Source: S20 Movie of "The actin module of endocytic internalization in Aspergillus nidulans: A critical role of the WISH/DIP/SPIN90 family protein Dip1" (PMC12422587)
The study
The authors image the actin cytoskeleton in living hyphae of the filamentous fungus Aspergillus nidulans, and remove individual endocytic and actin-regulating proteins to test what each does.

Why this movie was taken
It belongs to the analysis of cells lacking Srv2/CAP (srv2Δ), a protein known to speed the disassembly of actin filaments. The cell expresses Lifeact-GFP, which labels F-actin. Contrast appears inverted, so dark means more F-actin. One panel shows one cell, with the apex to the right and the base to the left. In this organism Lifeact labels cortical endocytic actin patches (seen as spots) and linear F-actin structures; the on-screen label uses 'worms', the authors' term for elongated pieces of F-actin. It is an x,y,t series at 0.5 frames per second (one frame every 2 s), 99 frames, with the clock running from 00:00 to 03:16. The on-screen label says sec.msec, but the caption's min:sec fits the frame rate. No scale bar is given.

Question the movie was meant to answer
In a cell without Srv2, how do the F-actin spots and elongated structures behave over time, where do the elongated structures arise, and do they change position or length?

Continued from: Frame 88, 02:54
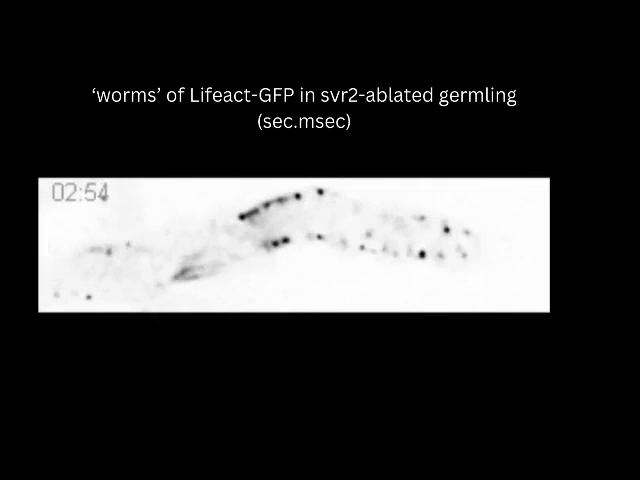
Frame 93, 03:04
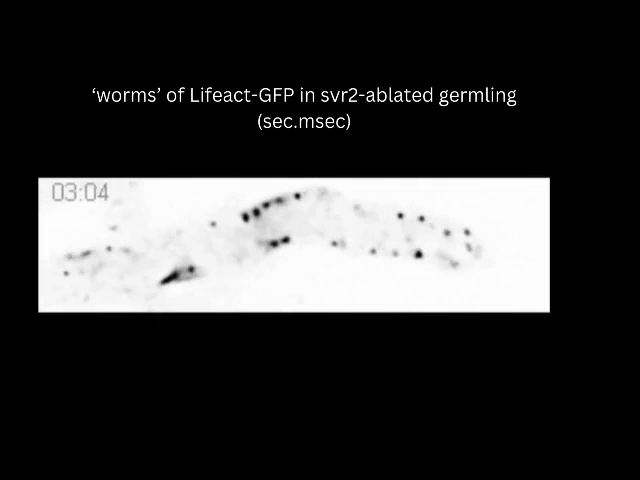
The fan of F-actin cables becomes a new thick worm, showing a route that does not start from a single patch. Its filaments gather at the baseward end, which turns into a strongly labelled rod by 02:56 while a looser brush still trails apexward. Visible strands draw together, so zippering by crosslinkers probably contributes. Gathering alone is not enough, however: total Lifeact signal in the structure rises by about half between 02:52 and 02:58, so filaments were also added or tilted into focus. The whole structure slides baseward, more slowly after about 03:00. Its trailing brush shortens, consistent with filaments being drawn together, perhaps by myosin. A focus within the brush at 03:04 may be a patch or denser bundle.

Basally, two foci in a row give way to a thin line by 02:58, which slides baseward and is shorter by 03:04: patches linked by filaments, or one worm unevenly in focus. At 03:02 a second, fainter line reaches apexward from its apexward end, and by 03:04 a spot and a short streak lie on that path.

The dense row's apexward patch is lost after 03:00, while its basal line resolves into separate patches, so it was probably not a worm. Near the tip, patches assemble on both flanks by 02:58–03:00, and several then weaken, so endocytic actin still turns over without Srv2.

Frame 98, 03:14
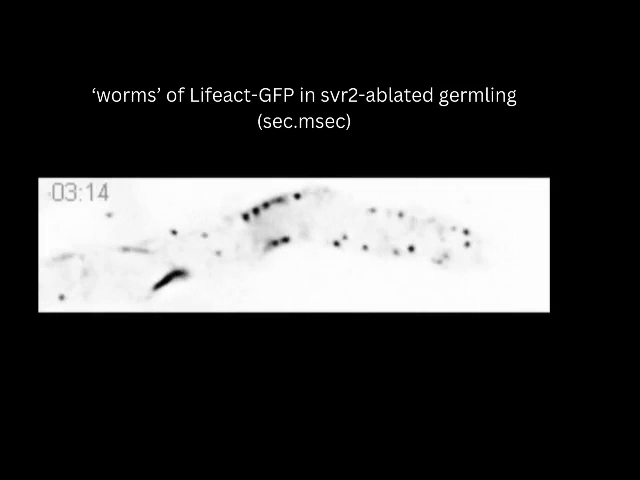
The cell finishes packing the loose cable brush into one compact worm, extending the zippering route I proposed. The focus within the brush is gone by 03:06, so it was probably a transient patch or dense spot. The brush gathers against the rod by 03:08–03:10, and by 03:12 a smooth, bent bundle remains, having moved only slightly baseward. Its thick part lengthens as strands are drawn in, while the whole structure keeps its length and its total Lifeact signal stays nearly level until about 03:10. That fits redistribution of existing filaments by crosslinking better than growth at this stage; a small later rise may be sharper focus.

Basally, a thin worm sharpens beside a small F-actin spot at 03:06. Its baseward end stays nearly fixed while its apexward end extends, roughly doubling its length by 03:12, then stops. Growth from a patch is possible, but a faint line already lay along much of this path at 03:02, so an existing filament coming into focus explains it at least as well. A neighbouring line slides baseward and fades almost completely by 03:14.

A basal flank patch sharpens from 03:06, while a strong subapical patch fades at 03:12 and signal returns there by 03:14. Fast patch turnover thus coexists, without Srv2, with the enduring mid-cell rows.

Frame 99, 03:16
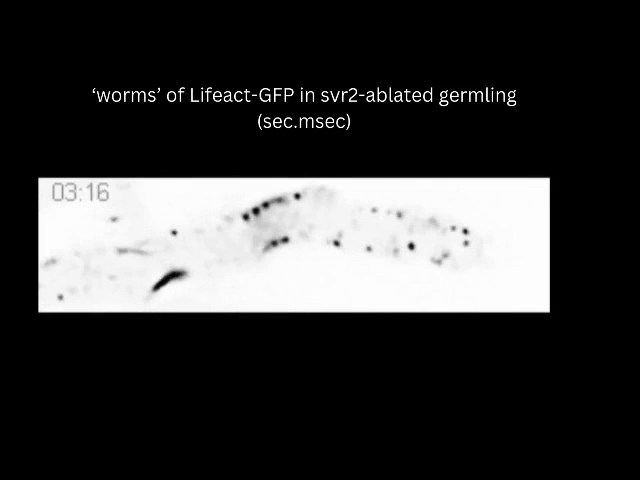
The cell ends with its three F-actin populations behaving differently. The newly packed thick worm keeps its bent shape, length and strong Lifeact signal almost in place, as expected of a compact bundle. The thin basal worm creeps slightly baseward without lengthening, so its extension has not resumed. A faint side strand beside its apexward half is now clearer, perhaps a filament splaying off or joining, or one entering focus. The neighbouring line, which I called almost gone, is still faintly present and farther baseward. Two small patches between these worms and the mid-cell rows fade within 2 s, and a close subapical pair becomes one, while the dense rows endure.

Across the movie, worms clearly change position and length in this cell. Some may arise at cortical patches, and at least one forms by gathering of cables. Losing Srv2 is not needed for such behaviour: in the study's movie S9, of a hypha with no mutation named, a thick worm also lasts nearly 2 min and drifts baseward. Slower disassembly may still make worms commoner or longer-lived here, but one cell cannot show that.

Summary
The hypha builds branched actin patches at endocytic sites and linear F-actin alongside them; normally, disassembly recycles both. Without Srv2, patches still assembled throughout. Near the tip and base, spots followed from appearance to loss were typically visible for about 10 s, and at the tip the longest lasted about a minute; losses could be abrupt (collapse after 00:28). Dense mid-cell rows on both flanks remained to 03:16, and more of their spots lasted over 40 s, although individual patches changed.

Worms varied in lifetime. A thick rod present at 00:00 stayed recognisable for about 2.5 min. It pivoted, bent at 02:06–02:10 and ran baseward at 02:22–02:26, then blurred by 02:42 while still drifting baseward. Other worms lasted only seconds. From 00:50 a strand extended from a patch row and crossed the cell. It detached by 01:26 and withdrew to the opposite flank, where a short bar present at 01:32 was nearly gone by 01:38. Meanwhile a thin cable slid baseward out of a fan of cables (01:10–01:34) and faded. From 02:54 to 03:12 the fan gathered into a thick, bent worm that persisted to the end. Tilt through focus complicates many changes in length.

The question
The movie answers this partly. Change of position is clear: the rod lies beside the mid-cell patches at 00:00, farther baseward at 01:44, and farther still at 02:30. Length also changes, most convincingly when the strand extends (00:50–00:58) and withdraws (01:24–01:30); the rod's reversals may be tilt. Spots range from seconds-long to persistent.

Origin is less certain. The spur at 00:50 is the best candidate for growth from patches; the basal worm at 03:06–03:12 is weaker, because a faint line already lay there at 03:02. The worm formed at 02:54–03:12 came from gathered cables. In a single focal plane, existing filaments can mimic either route. The filaments are probably formin-made, since movie S29 of the study reports no worms or cables in sepA1 at 37 °C.

This cell alone cannot assign anything to Srv2 loss. Movie S9, with no mutation named, also shows a thick worm lasting nearly 2 min and drifting baseward, so worms and their basal travel do not require it. In yeast, losing Srv2 does not strongly change patch dynamics (PMC5014199).

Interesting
1. Loose cables seem to zipper into a thick worm (02:54–03:12), so worms may be crosslinked bundles that resist severing. Total Lifeact signal there rose by about half up to 02:58, so actin was also added or came into focus; it then stayed nearly level until about 03:10 while the brush packed. Confidence is moderate. Fast z-stacks with tagged fimbrin or α-actinin, and acute formin inactivation, would separate bundling from polymerisation and tilt.

2. The rod and a neighbouring streak make the same baseward run and pause (02:22–02:30) past a stationary patch, suggesting cytoplasmic flow or a shared network rather than a motor on each worm. I am fairly sure of the matched motion but unsure of its cause. Tracking inert particles or organelles beside worms, and inactivating myosins conditionally, would test this.

3. Dense patch rows face each other mid-cell, with linear F-actin around them, for the whole movie. They could mark a future septum, or a region of slow or repeated patch assembly. Confidence in a septum is low: no ring forms, and in Neurospora patches are absent while the pre-septal cable tangle assembles (PMC4011870). Longer imaging with myosin II, whose strings coalesce into septal rings in A. nidulans (PMC3281053), and patch lifetimes compared with wild type using an endocytic coat marker, would decide.

